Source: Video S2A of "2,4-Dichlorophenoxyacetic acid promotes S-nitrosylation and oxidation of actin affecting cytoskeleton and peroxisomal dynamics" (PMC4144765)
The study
The authors spray Arabidopsis plants with the synthetic auxin herbicide 2,4-D (23 mM, in DMSO) and examine reactive oxygen species, nitric oxide, the actin cytoskeleton and organelles in the leaves. Control plants are sprayed with DMSO only; organelle movement was assessed 72 h after treatment.

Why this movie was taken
To look at two kinds of organelle together in living leaf epidermal cells. The plants are a cross of the marker lines px-ck and mt-yk: CFP labels peroxisomes (apparently shown in blue) and YFP labels mitochondria (apparently shown in yellow). Cell outlines and other structures are not labelled. Single panel, confocal microscopy, 30 frames, 1024 by 1024 pixels. The paper mentions five frames per second for its movies, but it is unclear whether this is acquisition or playback speed. No clock or scale bar is visible.

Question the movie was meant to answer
How do peroxisomes and mitochondria behave over time in these epidermal cells?

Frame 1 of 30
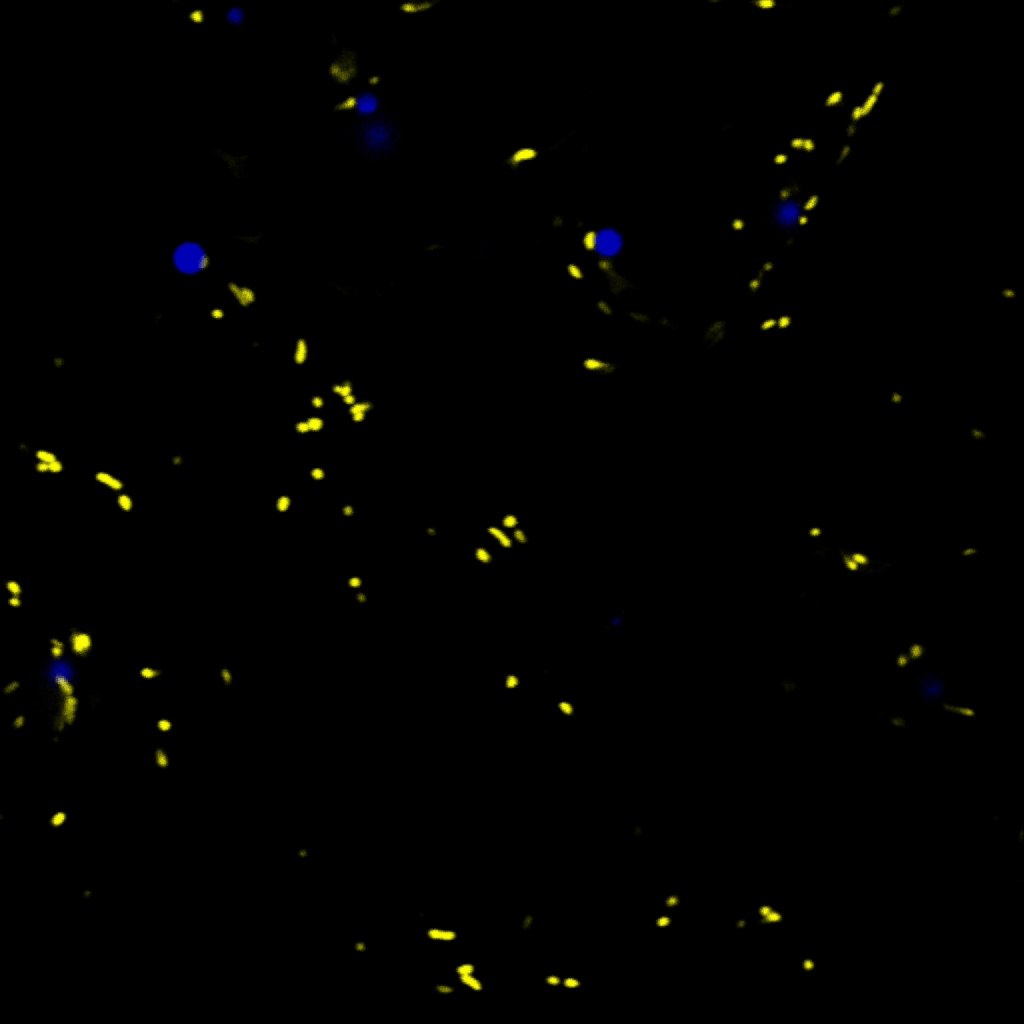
Leaf epidermal cells confine most of their cytoplasm to a thin layer and strands around a large central vacuole, so the mostly empty dark areas here are probably vacuole plus unlabelled cytoplasm. Within that layer, mitochondria carry YFP and peroxisomes carry CFP. In plant cells generally, myosin XI motors drive both along actin filaments, with pauses, short runs and fast streaming. The two also cooperate in metabolism: in photosynthetic cells, photorespiratory glycine passes from peroxisomes to mitochondria. The study asks whether 2,4-D, which raises reactive oxygen species and nitric oxide, disturbs actin and this traffic; this movie is probably the DMSO control, though unconfirmed.

At the start, the mitochondria are numerous, separate grains and short rods, some paired or clustered, rather than a fused network. Peroxisomes are far fewer, larger and round; the dimmer ones probably lie outside the focal plane. Mitochondria sit beside several peroxisomes, and one appears flattened against its neighbour, suggesting close contact, although overlap in depth could look similar. Some mitochondria line up in curved rows, perhaps along cytoplasmic strands or cell edges. Faint tails on a few could reflect movement during the scan or genuine elongation; one frame cannot show which organelles are travelling.

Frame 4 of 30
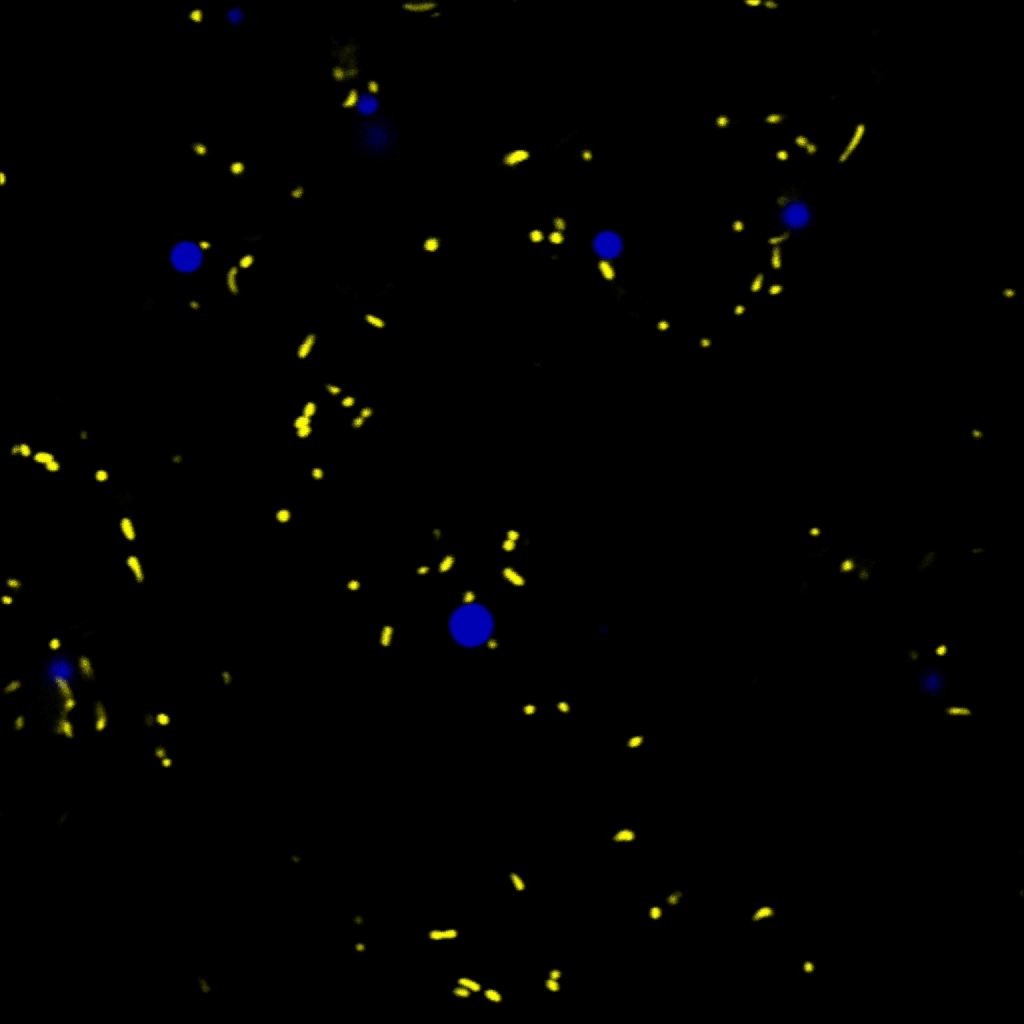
The cells are moving organelles selectively: some mitochondria travel while neighbours and most peroxisomes stay almost in place. Mitochondria change position along the same curved rows, including the arc beneath the upper central peroxisome, which supports the idea of shared tracks, probably actin in cytoplasmic strands. Others, including several isolated grains, barely shift, so whole-leaf drift cannot explain the movement. One mitochondrial cluster loosens into separate grains; overlap in depth makes fission impossible to claim.

A large peroxisome appears among the central mitochondria, after only a faint signal there one frame earlier, then shifts sideways. It probably rose into the focal plane rather than forming anew.

Contacts vary. The mitochondrion flattened against the upper central peroxisome leaves within one frame, and another later lies below it, so that contact was brief; a different peroxisome keeps a mitochondrion at its edge throughout, perhaps tethered, although replacement between frames is possible.

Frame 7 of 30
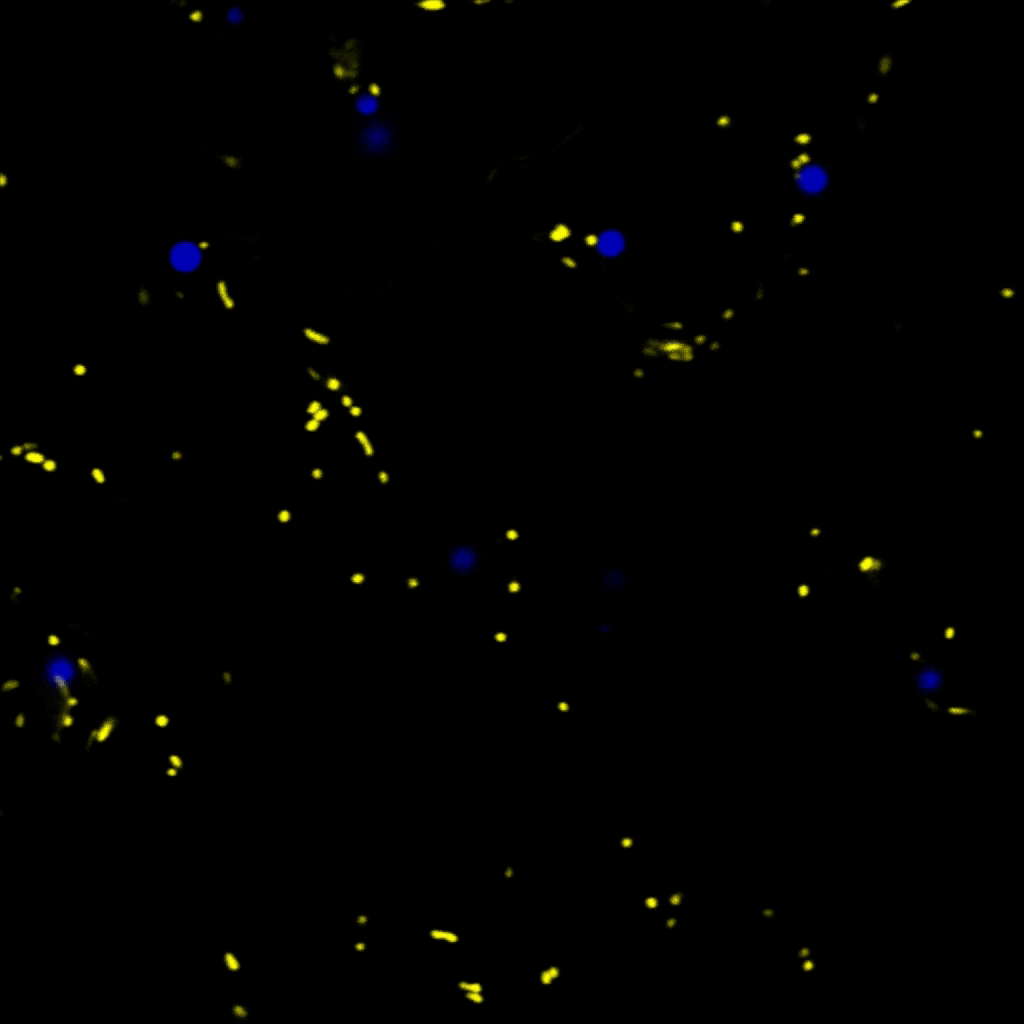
The cells now move peroxisomes as well as mitochondria, but only some of them, so the note that most stay almost in place needs qualifying. The upper-right peroxisome advances at every step along the same curved row its mitochondria use and sharpens as it goes, which fits actin-myosin transport on a shared strand. The large central peroxisome creeps, then takes a longer step and dims and shrinks in view, probably sinking toward deeper cytoplasm; if the dim body is a different peroxisome, the large one has left the focal plane even faster. Most of the mitochondria around it disperse or leave focus too.

Other organelles hold position, including the left peroxisome and its attached mitochondrion, so a tether looks more likely. The upper central peroxisome loses its lower neighbour, and a mitochondrion then sits at its side for two frames.

At the base of the arc, blurred mitochondria gather into a denser group. Streams may be converging there, or a deeper strand may be coming into view.

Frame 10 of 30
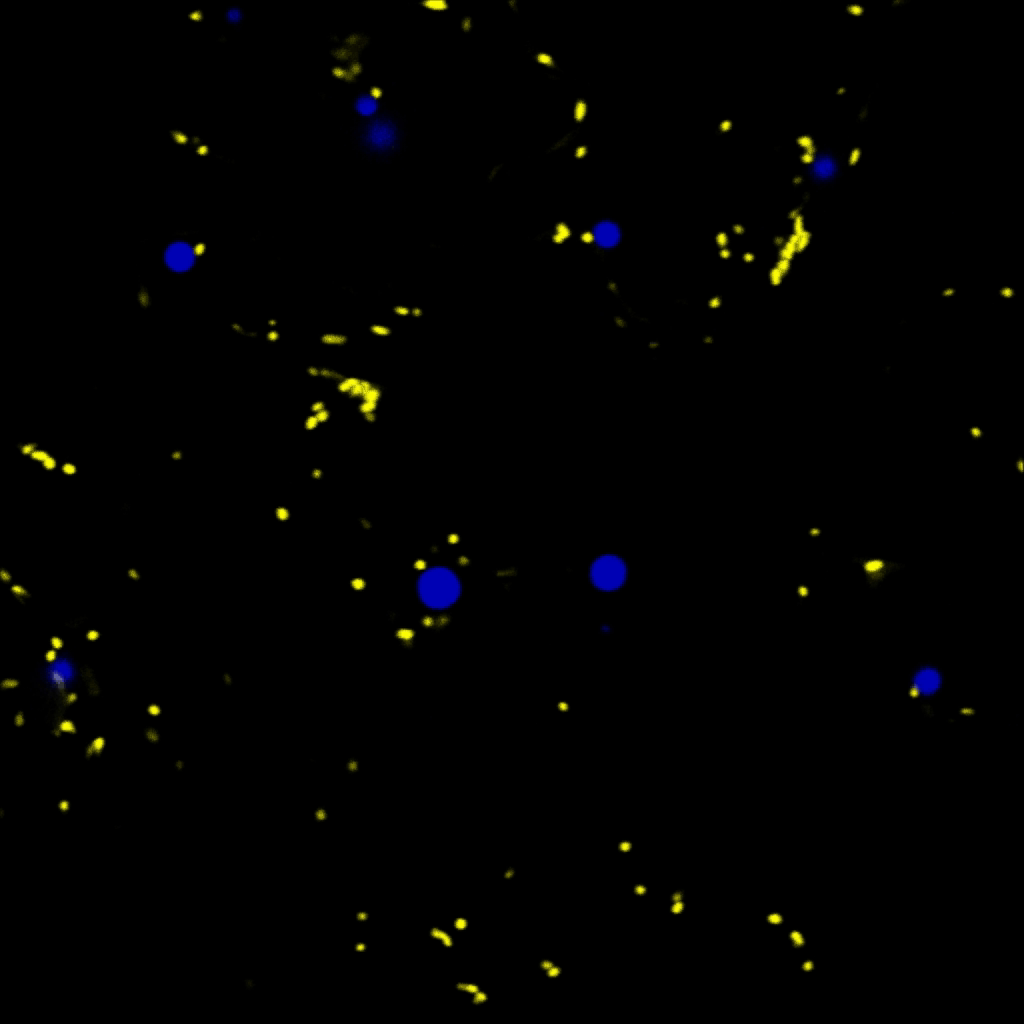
The cells now move mitochondria in convoys. The blurred group at the base of the arc climbs toward the upper-right peroxisome, covering most of the distance in two steps, then nearly stalls and packs into a sharply focused file. It was therefore a travelling group that rose into focus, probably carried along an actin-lined strand or in flowing cytoplasm; the stall may mark a junction or crowding. To the left, strung-out mitochondria also gather into a clump beside a trio that hardly moves, so transport and anchoring coexist within a short distance.

A large central peroxisome returns to focus and creeps sideways, so the earlier apparent sinking was probably temporary. The one beside it brightens steadily with little sideways motion, as expected for movement in depth; local focal drift could contribute. Mitochondria around the large peroxisome keep changing places.

Two peroxisome–mitochondrion pairs, the left and upper central ones, stay together through small shifts, strengthening the case for tethering, though a shared cytoplasmic drift would look alike.

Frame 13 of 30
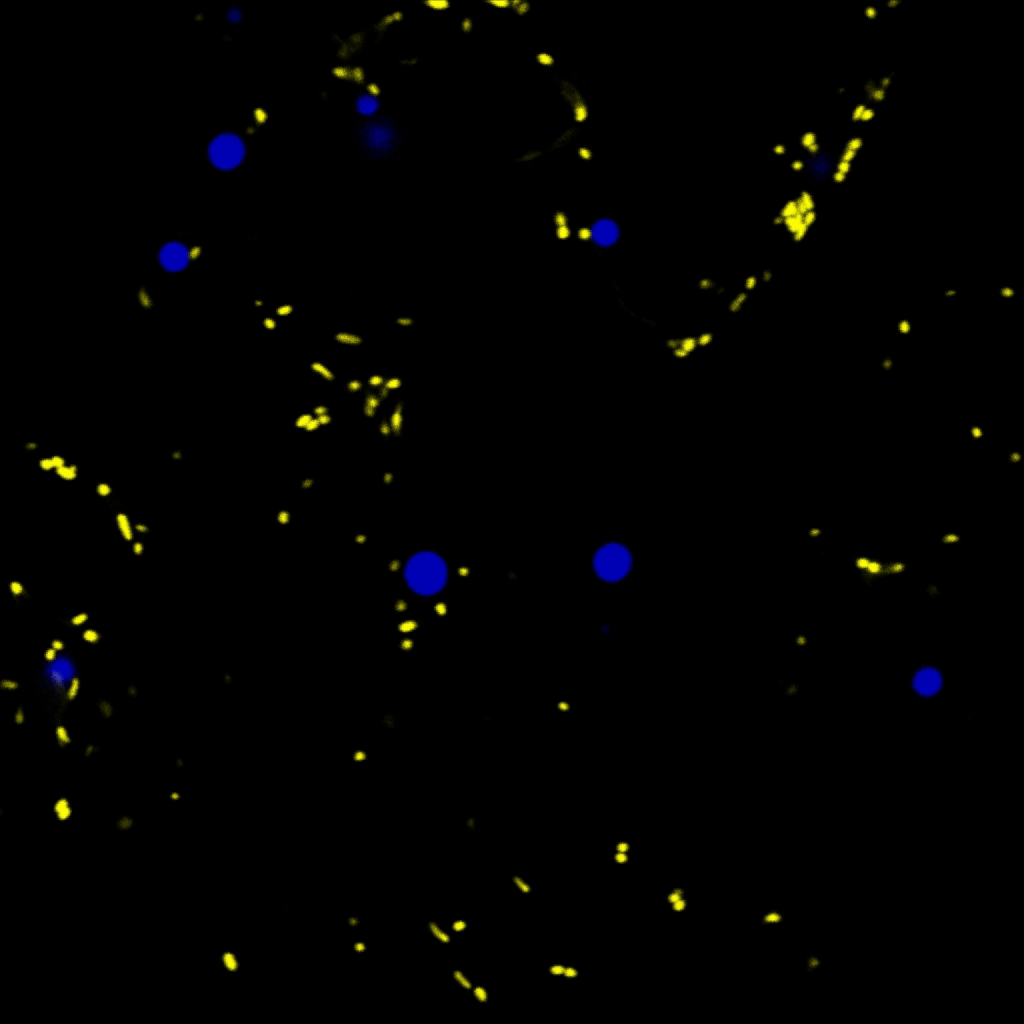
The cells keep loading the same track: a second batch of mitochondria appears along the arc below the upper central peroxisome and advances the way the earlier convoy went. The stalled file packs into a rounder clump while a short string of mitochondria leads on past it, consistent with crowding at a bottleneck, although clustered anchoring is possible. The upper-right peroxisome beside it fades almost in place, so it probably sinks out of focus.

To the left, the mitochondrial clump loosens into separate grains beside the still-anchored group, so such gatherings are transient. Above, a peroxisome arrives bright and full-sized within one frame, then steps sideways, which suggests transport into focus rather than biogenesis.

The large central peroxisome shifts back and forth with little net progress, as if weakly held. The left and upper central pairs persist, but the lower-right peroxisome loses its mitochondrion within one frame, so contact stability differs between organelles.

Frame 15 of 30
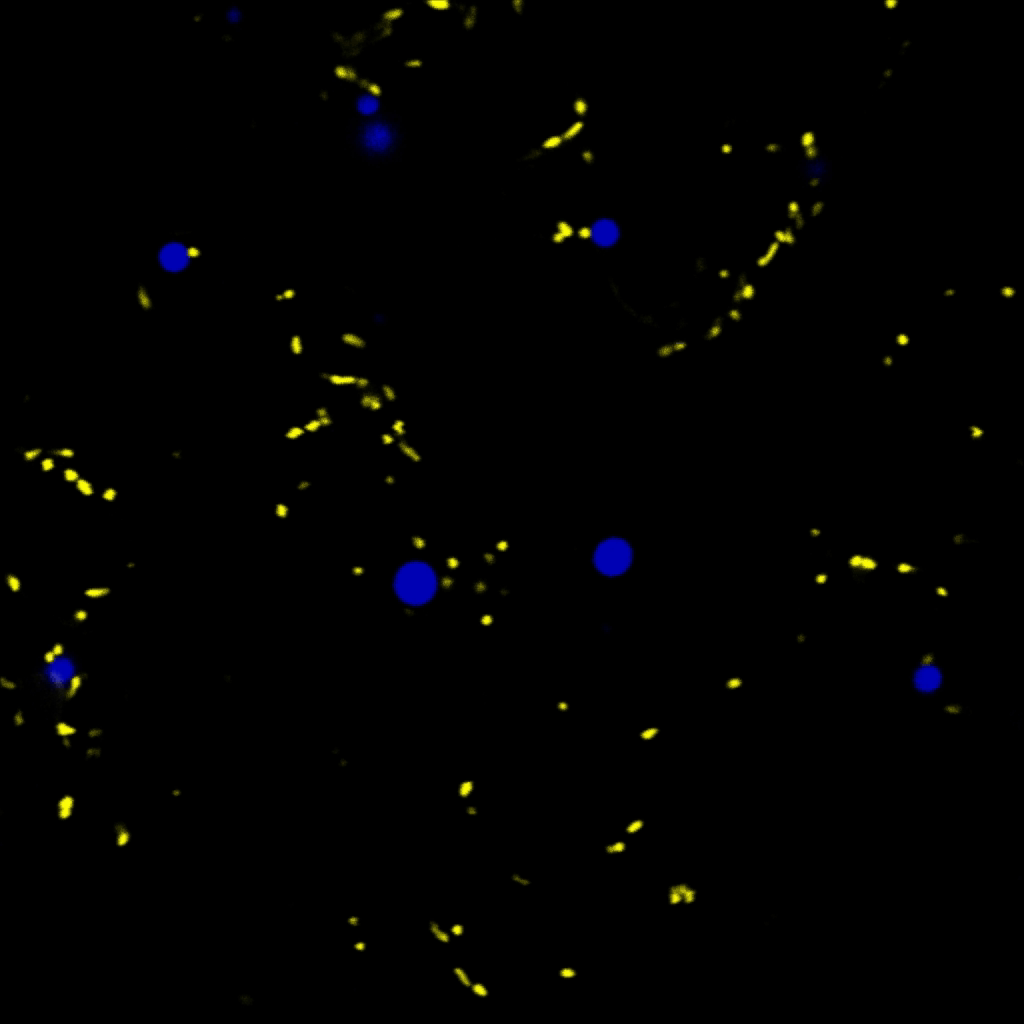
The cells now clear the bottleneck. The packed mitochondrial clump by the faded upper-right peroxisome shrinks sharply in one frame and is gone by the next, as is the string that led past it. Mitochondria are now strung along the arc below, where the second batch has spread into a file. The crowding was therefore temporary, which argues against stable anchoring there; onward transport, loss from focus and some backtracking could all contribute. At the left edge another packed row also opens into separate grains.

The peroxisome that had arrived abruptly at upper left vanishes within one frame, too fast to suggest degradation, so it was probably carried away or left the focal plane. The large central peroxisome still wobbles, but its mitochondrial neighbours now lie mostly on its other side, so they move independently of it.

The left and upper central pairs persist. A dim mitochondrion reaches the lower-right peroxisome, showing that lost contacts can be replaced.

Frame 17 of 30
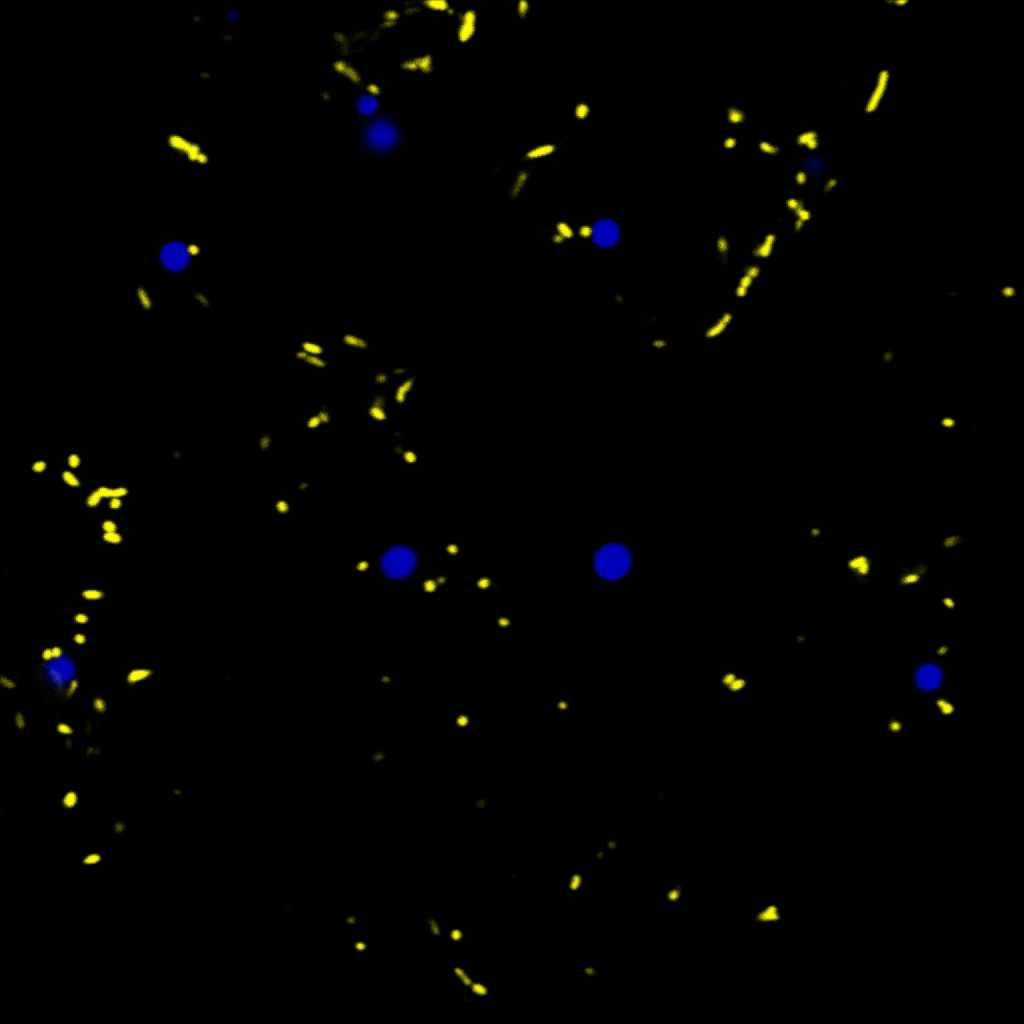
The cells keep feeding the arc below the upper central peroxisome: its mitochondria gather into a brighter file, and the route now appears to run past the faded upper-right peroxisome. There, a mitochondrion with a faint trail comes into view, and one frame later a long bright rod lies farther along the same line. This supports onward transport as one way the earlier clump cleared. The rod may be a stretched mitochondrion, several in close file, or movement during the scan.

At the left edge, the row that had opened packs together again, then loosens as its leading end advances, so bunching and spreading can accompany travel.

The large central peroxisome steps one way, then farther back while shrinking and softening in view, probably sinking; its neighbour hardly shifts sideways. A dim peroxisome appears above them for one frame, showing that some pass quickly through focus. The left and upper central pairs persist, whereas the lower-right peroxisome's replacement mitochondrion brightens, then separates, another short-lived contact.

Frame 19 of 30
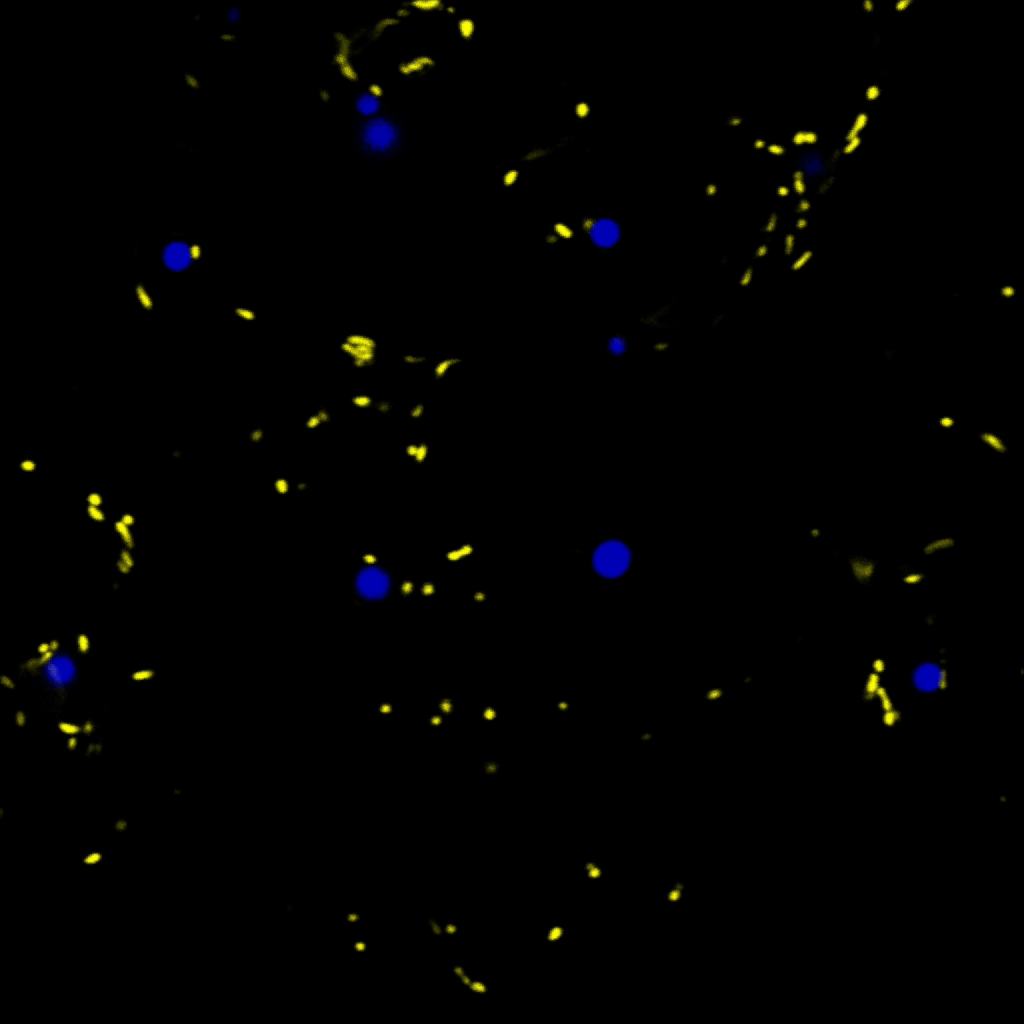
The cells keep shifting mitochondria in batches. The file on the arc below the upper central peroxisome drains from its base, and mitochondria line up beyond the faded upper-right peroxisome, further support for onward transport along this route. Between the left peroxisome and the cell interior, a loose string of mitochondria forms in one frame, then packs side by side while nearby grains hardly move. Converging strands or a stalled track could do this; fusion is not shown.

A small peroxisome appears near the arc's base within one frame, too fast for growth, so it was probably carried into focus.

The large central peroxisome makes one long step, then a short one. It stays bright, but by the second step its outline is as small and soft as any since it returned to focus, so it is probably still sinking as it moves. The steps bring it up to a mitochondrion that had moved less.

The left pair persists and shifts slightly together. The upper central peroxisome's partner dims and shifts, so that contact may be ending. At the lower-right peroxisome, a dim mitochondrion lies along one edge as a chain gathers nearby on the opposite side, without clear contact.

